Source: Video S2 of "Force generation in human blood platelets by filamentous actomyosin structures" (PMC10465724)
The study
The authors place purified human platelets on soft, fibrinogen-coated polyacrylamide gels (34 kPa) containing fluorescent beads, activate them with thrombin, and record actin (live SiR-actin stain) and bead positions together. Bead displacements are converted into maps of the traction that the platelet exerts on the gel.

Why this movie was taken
It overlays the traction map and the actin outline for one example platelet. It is a computed map, not a raw fluorescence image. Background colour is traction magnitude (no colour bar in the frames; presumably dark blue low, red high). White arrows: force direction. Black line: detected boundary of the actin area. Blue/cyan star: centroid of that boundary. Magenta crosses: detected local traction peaks (those above 50% of the highest traction at that time point). Orange cross: centroid of those peaks. The thrombin dose for this cell is not stated. One frame every 7.5 s; printed clock (mm:ss) runs 00:00 to 32:22. Scale bar 5 µm.

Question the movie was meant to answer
Where and when does traction appear under a platelet, and how does its pattern relate to the cell outline?

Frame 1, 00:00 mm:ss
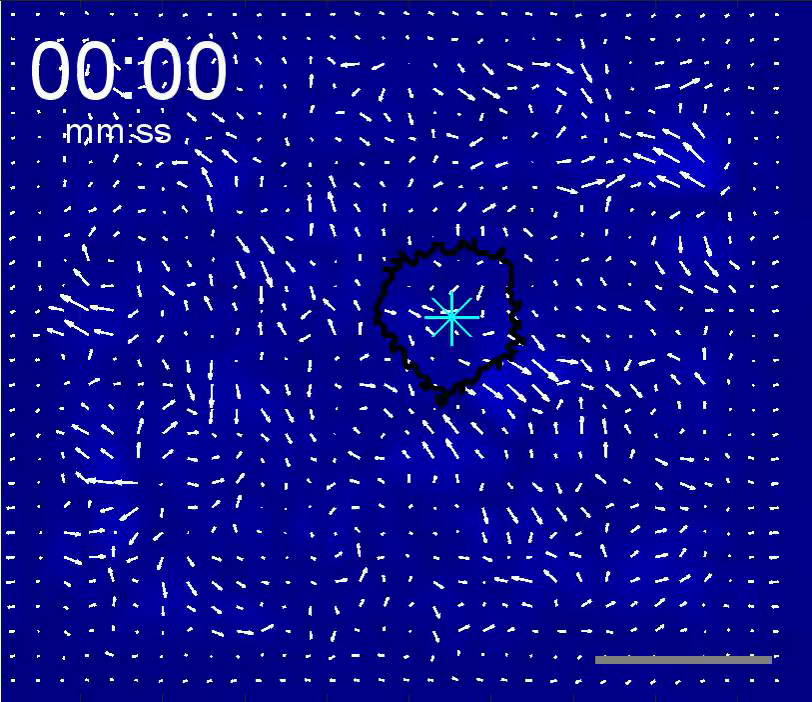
A human platelet, a cell fragment without a nucleus, has settled on a soft gel coated with fibrinogen, the ligand for its main integrin, αIIbβ3. From other work, thrombin cleaves PAR1 and PAR4 receptors, and the resulting calcium and RhoA signals activate the integrin, drive actin assembly and switch on non-muscle myosin IIA. Myosin then pulls on actin filaments linked through talin to the bound integrins; in a clot, this pull tightens fibrin and shrinks the plug. Here the gel replaces fibrin, so its deformation reports where and when the platelet pulls.

At this point the platelet is attached and holds enough actin to be outlined, but it exerts no traction that can be told from background. Its actin area is compact and roughly 4 µm across, close to the size of a resting platelet, so it has probably spread little. Forces beneath it are small and share no inward direction, whereas a contracting cell should pull its margin toward its centre. The larger arrows just beyond its lower edge are no stronger than those far from any outlined cell, so they are most likely bead-tracking noise. Adhesion and some actin assembly thus appear to precede measurable contraction, though weak forces below the noise cannot be excluded.

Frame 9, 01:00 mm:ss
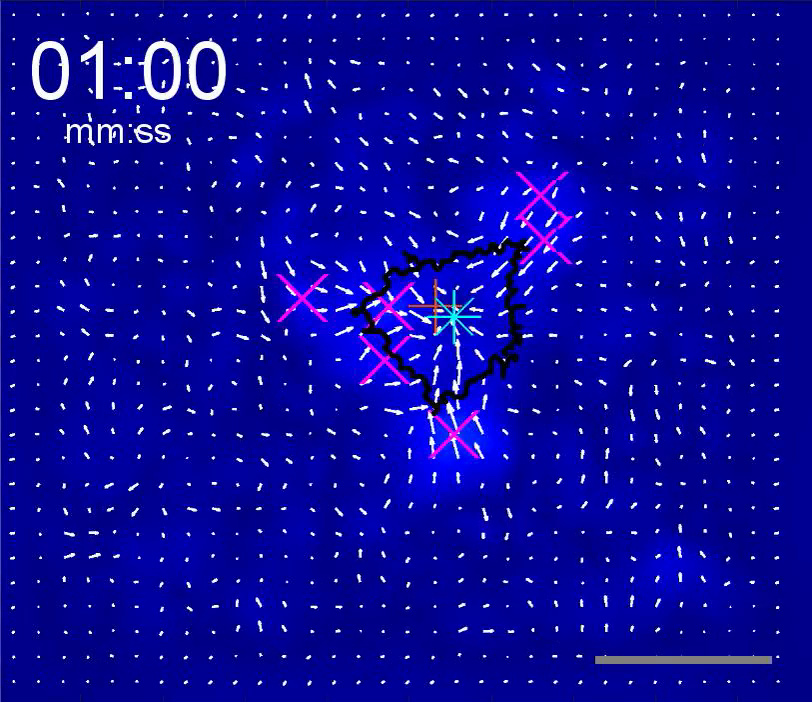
The platelet has begun to contract, pulling the gel inward. Arrows converge on its centre by about 00:30, and by 00:52 traction clearly exceeds background near three sites: the lower tip, the upper-right corner and the left side. At first the gel beneath the platelet's middle is loaded about as strongly as at the left side, so force is only starting to concentrate at the margin. A free-standing cell's pulls must nearly cancel, which fits these opposing directions. Probably myosin IIA is now tensing a shared actin network anchored through integrin clusters at these sites.

The actin area has hardly grown (about 13 to 14 µm²); it has become triangular, with corners facing the traction sites and straighter edges between them, as expected of a cortex stretched between anchors. Measurable force therefore starts with almost no net spreading of the outlined actin.

Several peaks lie about 1 µm or more outside the outline. The paper's actin movie of what appears to be the same platelet shows a thin spike at the upper-right corner and dim actin beyond the left margin by 01:00. Thin protrusions with too little actin to be outlined are therefore probably pulling there; in other work, platelets meeting fibrinogen first extend filopodia (PMC7281675). The coarse force grid and smoothing could still displace peaks outward.

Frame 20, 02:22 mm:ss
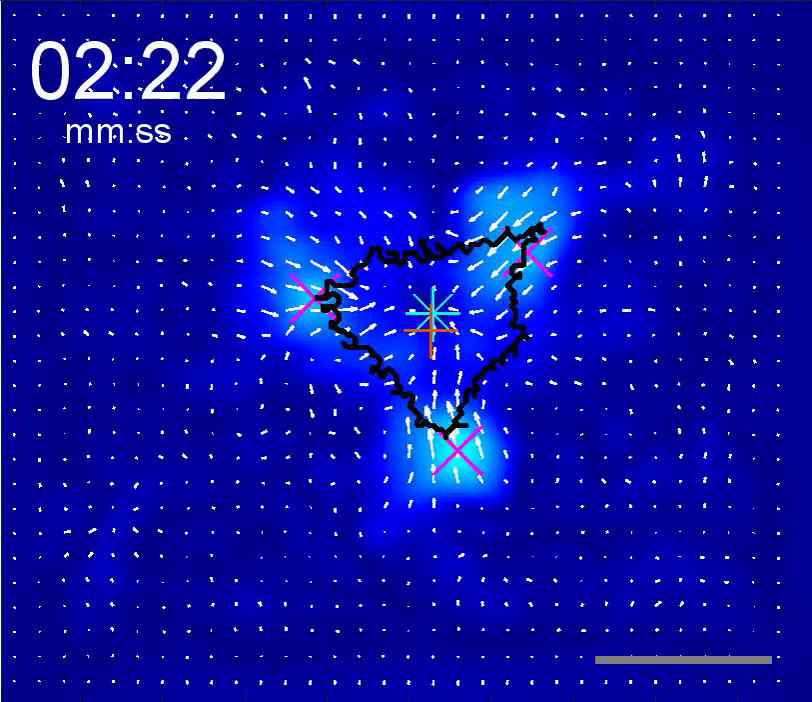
The platelet now spreads and contracts at the same time, concentrating its pull at three anchors. Traction climbs steadily at all three, most strongly at the lower tip by 02:22, while the middle of the platelet stays low. The inward forces still oppose one another, as expected if myosin IIA loads one connected actin network. The minor peaks drop out by 01:30, but this need not mean lost adhesions, since the 50% cutoff rises with the strongest site.

The actin area widens from about 5 to 6.5 µm, mainly because its three corners advance. The upper-right corner meets its traction site by about 01:30; the left does so only near 02:22, and the lower tip is still slightly short. The traction sites themselves move little, so actin is extending toward places already under load. This favours the earlier idea of thin, actin-poor protrusions that pull first and then fill with actin, probably reinforcing their integrin anchors, although map smoothing could still contribute.

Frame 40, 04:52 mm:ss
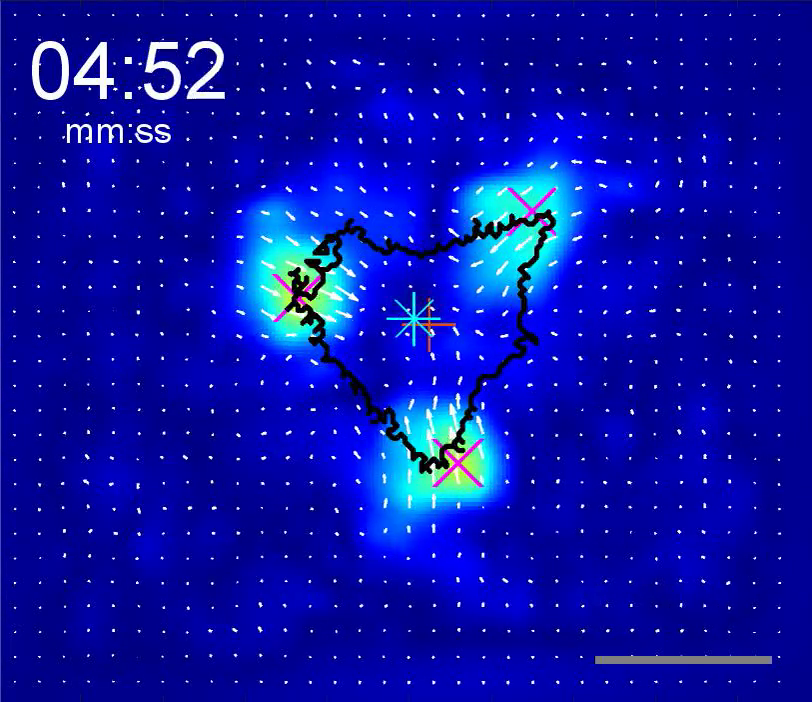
The platelet keeps raising tension through the same three anchors rather than adding new ones. Peak traction climbs steadily at the left and lower sites, which become the strongest, and rises less at the upper-right site. That site is broader, so its total pull may still balance the other two. Its second peak comes and goes, probably as the detector splits one broad zone, so this is not evidence of adhesion turnover.

The traction sites shift outward by no more than about half a micrometre, so the integrin anchors appear to hold as the load grows. More active myosin IIA, better-aligned actin, or talin-vinculin reinforcement could each explain the rise; this map cannot separate them.

Actin continues to spread, to about 7.5 µm across. The left corner advances into its traction zone, and the lower tip essentially reaches its own, further supporting actin filling sites already under load. The central area stays nearly traction-free, as expected if tension crosses the cell and reaches the gel mainly at the corners.

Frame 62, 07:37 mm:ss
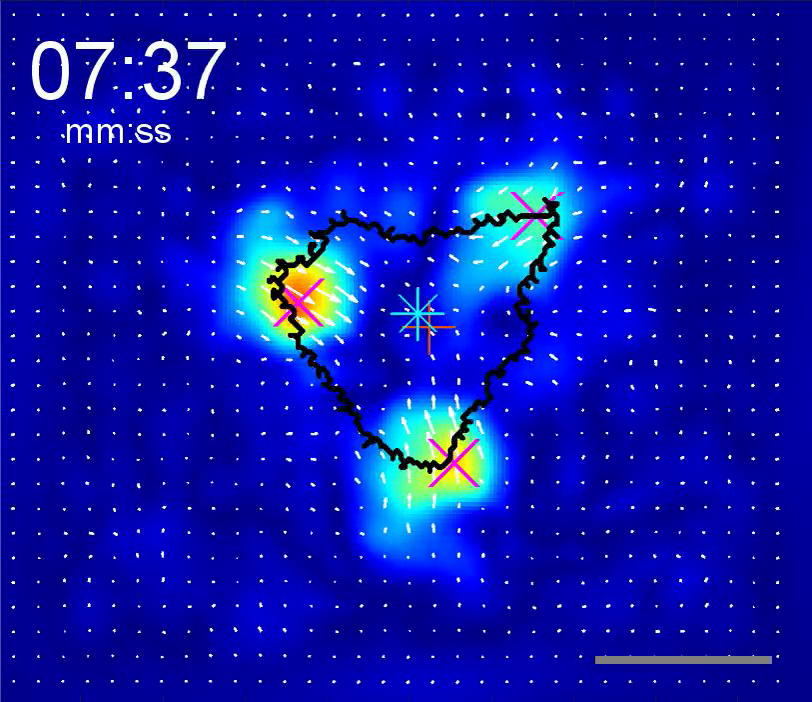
The platelet keeps contracting through the same three anchors, but the load becomes less even. Peak traction climbs by about a third at the left anchor, making it clearly the strongest, and by roughly a fifth at both the lower and upper-right ones. Forces must still nearly cancel, so the broad upper-right zone probably contributes through its area. Local recruitment of myosin IIA or reinforcement of integrin-talin links could explain the larger left-hand gain, but neither is visible here.

Spreading has slowed without stopping: the actin area grows from about 30 to 37 µm², while its width reaches only about 8 µm. The lower-left flank advances most, by roughly 0.6 µm, and the upper edge and the blunter lower tip move out by about 0.3–0.4 µm, so actin is also filling the concave sides between the corners. Tension and spreading therefore still rise together. The left peak stays in place while the actin edge moves just past it, which again suggests a stable anchor being overgrown by actin. Weaker inward traction persists beyond the lower edge, where an actin-poor protrusion or map smoothing remains possible.

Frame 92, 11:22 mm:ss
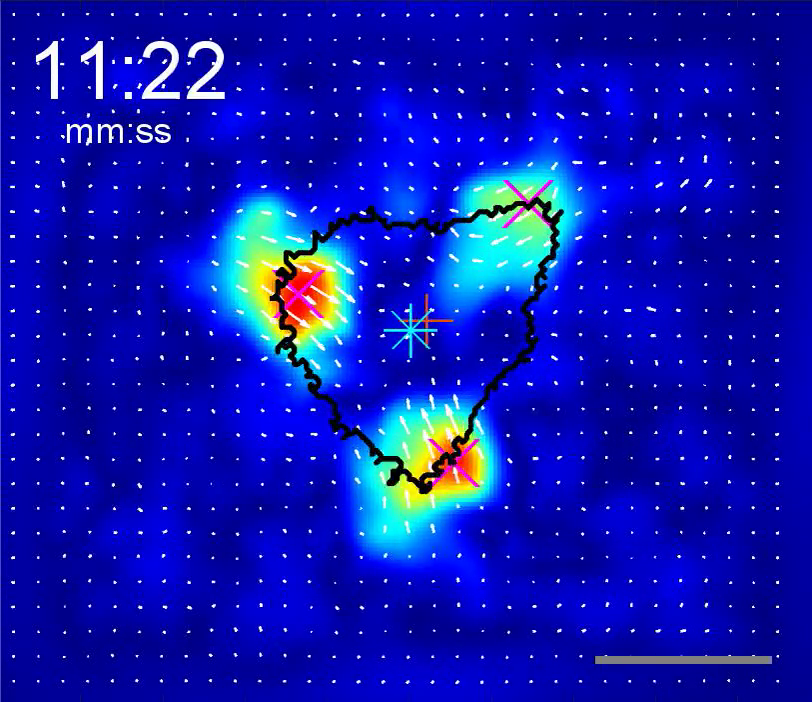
The platelet keeps spreading slowly while its tension rises through the same three anchors, which stay in place. Peak traction climbs by roughly a fifth at all three, slightly more at the lower anchor and steadily at the left one from about 08:30. The left site remains strongest, but the growing load is shared across the cell rather than left-sided. Continued myosin IIA activity on a connected actin network would explain this, with integrin links holding or strengthening under load.

The actin area grows from about 37 to 43 µm² although its width hardly passes 8 µm, because the upper edge and the lower tip each move out by roughly 0.3–0.4 µm and the straight sides begin to fill. The contraction is therefore not yet isometric. The lower tip's advance brings the actin edge almost onto the traction peak there. Just beyond the left edge, a side lobe of inward traction also strengthens without the actin outline reaching it. An actin-poor protrusion may be pulling there, but smoothing of the stronger main peak could contribute.

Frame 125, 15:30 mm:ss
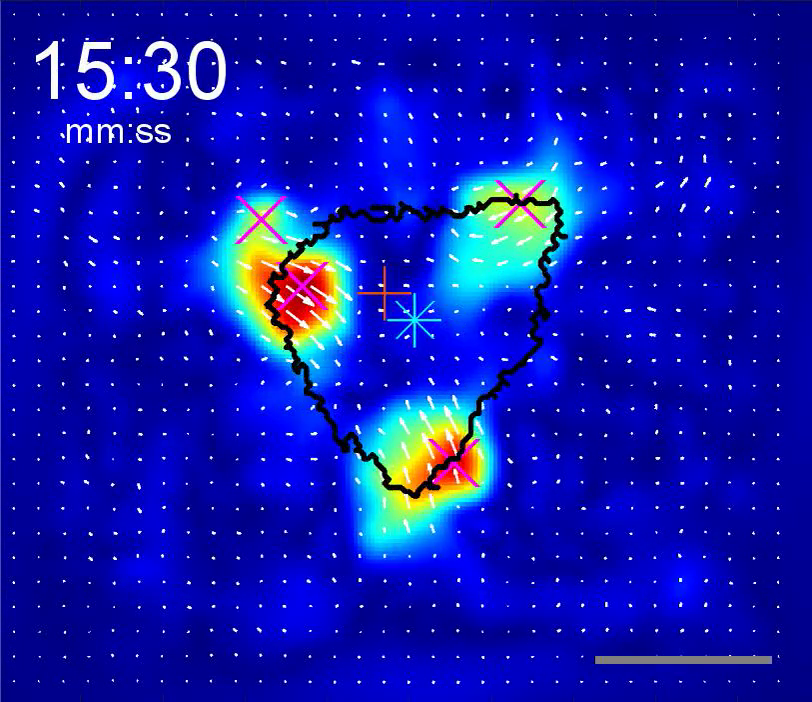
The platelet is still gaining tension and area, but both are slowing. Peak traction rises by about a tenth at each of the three anchors; the left one climbs until about 13:15 and then nearly levels, while the lower and upper-right sites drift upward to 15:30. Myosin IIA pull may be nearing balance with the gel's elastic resistance, or with the load its actin-integrin links can carry. The actin area grows from about 43 to 46 µm², mostly by small advances along the upper edge and flanks rather than at the corners, so the platelet is filling out between anchors that stay put.

Between about 13:15 and 14:52 the upper-right anchor repeatedly drops off and returns to the list of detected peaks from one frame to the next, while its inward traction persists throughout. It is hovering near half of the left-hand maximum, so the adhesion did not let go, and the jumps in the peak centroid do not mean the cell's force centre moved.

The lobe beyond the left edge strengthens by over a quarter, faster than the anchors, and is marked as its own peak in single frames at 12:30 and 15:30, over 1 µm outside the outlined actin. Such brief marking reflects the same cutoff, so it shows a real side lobe of traction but not yet a separate adhesion; a thin, actin-poor protrusion or an elongated adhesion zone are both possible.

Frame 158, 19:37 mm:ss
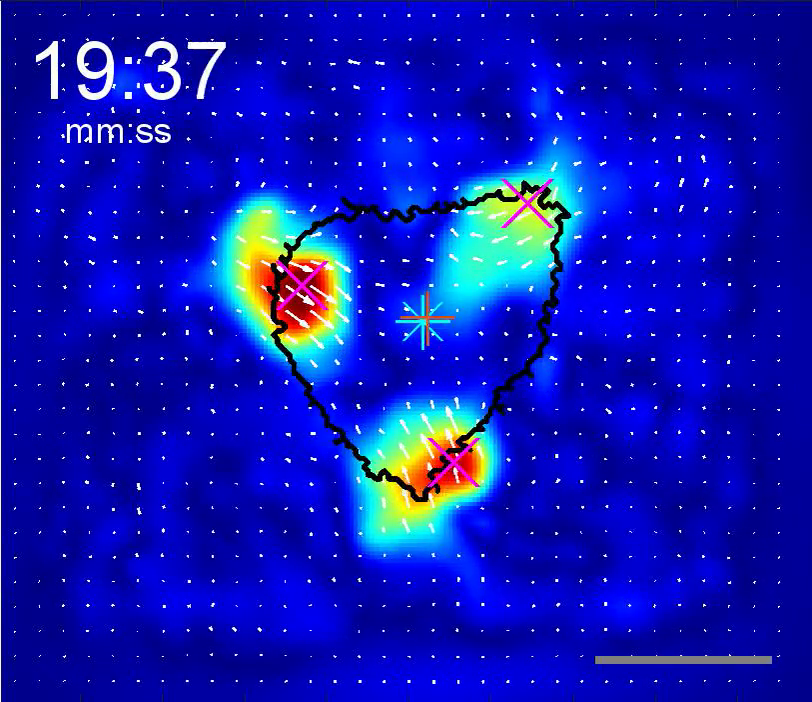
The platelet is approaching a steady contraction: the same three anchors carry the load and gain only a few percent in peak traction. The lower anchor gains as clearly as the left, its strong zone nearly doubling in area, while the upper-right rises slightly. The left site reaches the top of the colour scale by about 19:00, so from then on its further rise can be judged only from how far its strongest zone extends. Myosin IIA probably keeps tension near the limit set by gel resistance and integrin-actin links, with slow motor recruitment or adhesion reinforcement adding force locally.

The actin area still creeps outward, from about 46 to 49 µm², by roughly 0.1 µm around the margin, most along the right-hand flank. The contraction is therefore nearly, but not fully, isometric.

The lobe beyond the left edge is marked as a separate peak only once more, at 16:37, yet its inward traction strengthens slightly and joins the main anchor as a shoulder. One elongated adhesion zone, a thin protrusion or map smoothing could each explain it.

With three peaks again, their centroid lies close to the actin centroid. This shows that the anchors are arranged around the platelet's centre, not that they pull equally.

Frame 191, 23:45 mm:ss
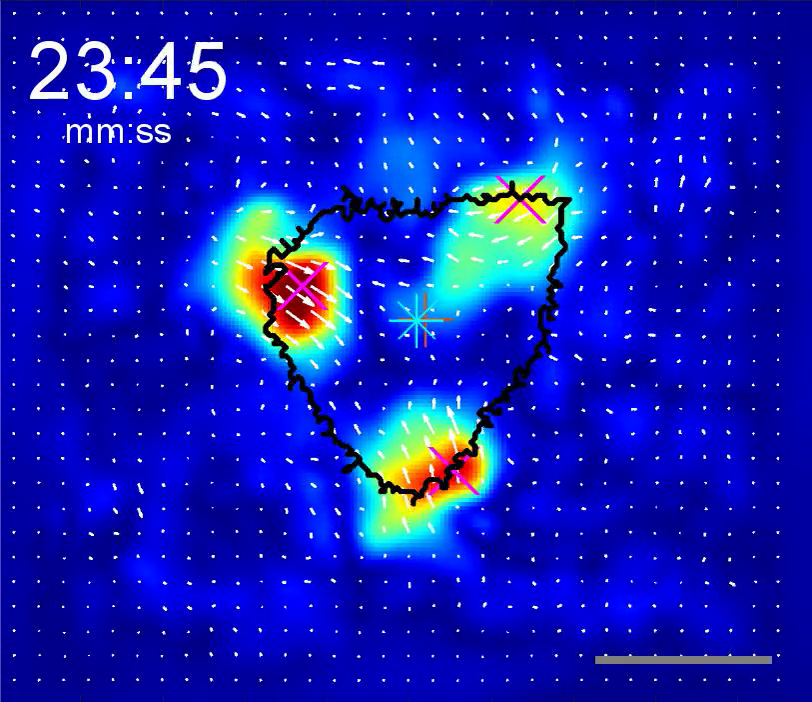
The platelet keeps up its contraction, and the main gain is now at the upper-right anchor. Its peak rises by nearly a tenth, mostly after about 22:00, and its loaded zone widens by about two fifths and reaches further toward the middle of the cell. The lower anchor holds steady. The left peak sits at the top of the colour scale, but its strongest zone widens by about a fifth, so load there probably still grows slowly. Because the left and upper-right pulls partly oppose each other, their joint rise fits tension shared through one actin network and needs no new adhesion. Between about 19:50 and 21:45 the upper-right site is often not marked as a peak although its traction does not drop, again because it lies near half of the left-hand maximum.

The actin outline expands slightly, to about 52 µm², and does not retract. The paper's actin movie of the same platelet shows no clear advance of the actin edge over these minutes, so part of this gain may come from edge detection. The anchors therefore resist sustained pull without visible slipping, probably as myosin IIA continues to cycle against integrin links that hold; in a clot, such persistence would keep fibrin under tension. The far end of the shoulder beyond the left edge weakens slightly while the main left anchor strengthens, so load may be concentrating nearer the outlined actin.

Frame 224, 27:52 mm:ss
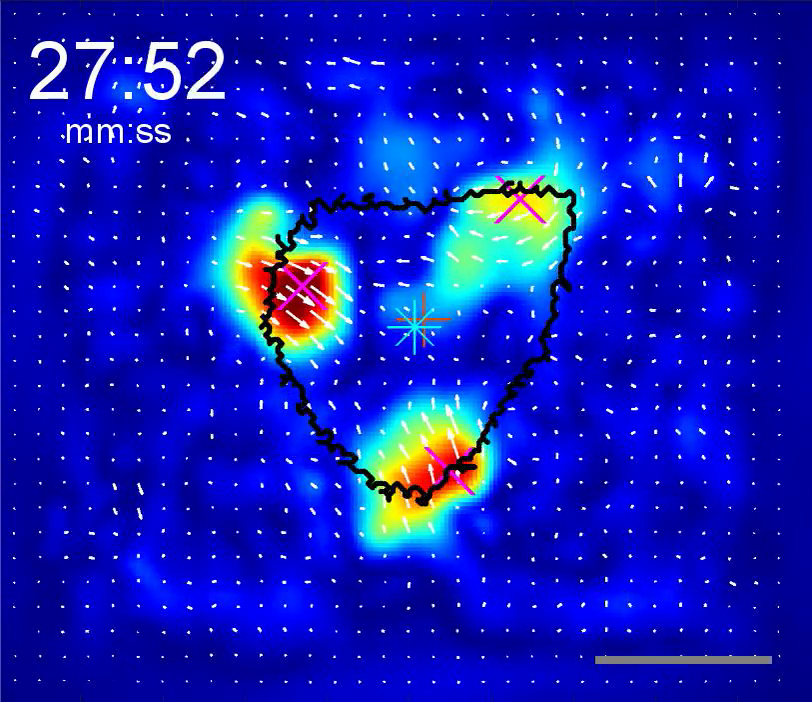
The platelet has reached a force plateau, holding its contraction on the same three anchors for another four minutes. The left anchor's strongest zone widens only marginally. The lower anchor strengthens modestly by about 25:00, then fluctuates without a steady climb, and the upper-right one peaks slightly near 26:15 before returning to about its earlier level.

Polyacrylamide is mainly elastic, so the gel would recoil if the platelet let go; sustained traction means the cell is still holding it. Cycling myosin IIA could maintain this tension, but a cross-linked actin network could also store part of it with less motor work. The map cannot separate these.

The actin outline meanwhile drifts outward by roughly 0.15 µm, from about 52 to 56 µm², mostly along the upper-right and lower-left sides. The paper's actin movie of the same platelet shows a smaller gain, so slow spreading and easier detection of a dim edge probably both contribute. Small outward growth thus continues without adding measurable force. The shoulder beyond the left edge persists as the main zone widens toward it, which weakens my suggestion that load was concentrating nearer the outlined actin.

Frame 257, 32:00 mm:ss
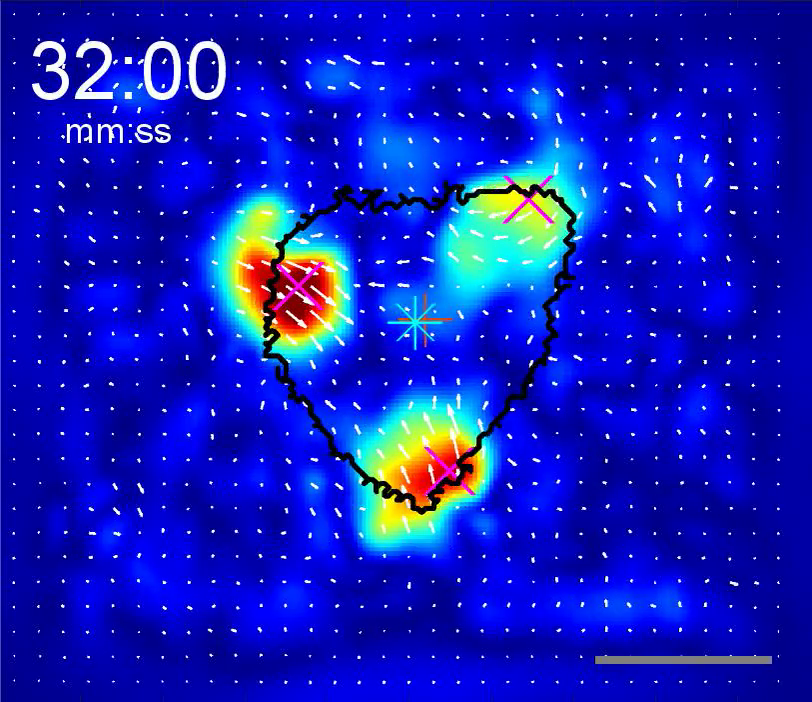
The platelet now holds both its force and its area: the same three anchors pull inward and the actin outline stays near 56–57 µm², about 9 µm across. Load still shifts slightly among the anchors. The left anchor's strong zone extends a little further outside the outline, and weaker traction beyond the left and lower edges also rises. The upper-right anchor eases by several percent while its loaded zone shrinks, a small partial unloading rather than a release. The lower peak varies little. The gel does not recoil broadly, so the platelet shows no general relaxation in about 32 minutes; either cycling myosin IIA or tension stored in cross-linked actin could explain this.

The lobe beyond the left edge is marked as its own peak in most frames between 30:22 and 31:07 and again near 31:45, about 1 µm outside the outlined actin. Its recurrence in one place makes it a persistent site of traction, though the outlined actin never fills it. My early idea that actin-poor protrusions pull first and then fill with actin therefore does not hold everywhere; a stable thin protrusion or map smoothing remains possible there.

Over the whole record, traction rises at a few sites set early at the margin and the centre stays weakly loaded. Spreading does not stop early: it slows along with the rise in force, and both end in a plateau.

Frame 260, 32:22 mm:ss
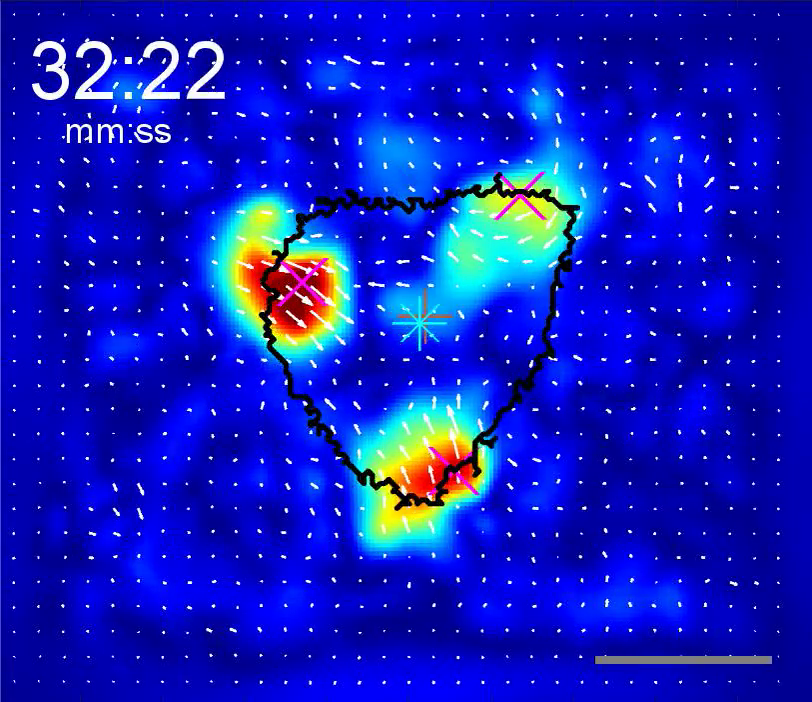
The platelet does not visibly change over these last 22 seconds: it keeps its near-isometric contraction on the same three anchors. Traction at the left, lower and upper-right sites stays level and still points inward, and no anchor releases. The record therefore ends with the platelet under tension, and whether or when it would relax remains unknown.

The actin boundary does shift by a few tenths of a micrometre between neighbouring frames, mainly along the upper edge and at the lower tip, but these shifts reverse or have no matching change in traction. They are probably mostly noise in finding the edge of a dim stain, though fast actin turnover at the margin could add to them. Either way, the load-bearing links between actin, integrin and fibrinogen appear steadier than the outlined edge. That outline is still about 9 µm across.

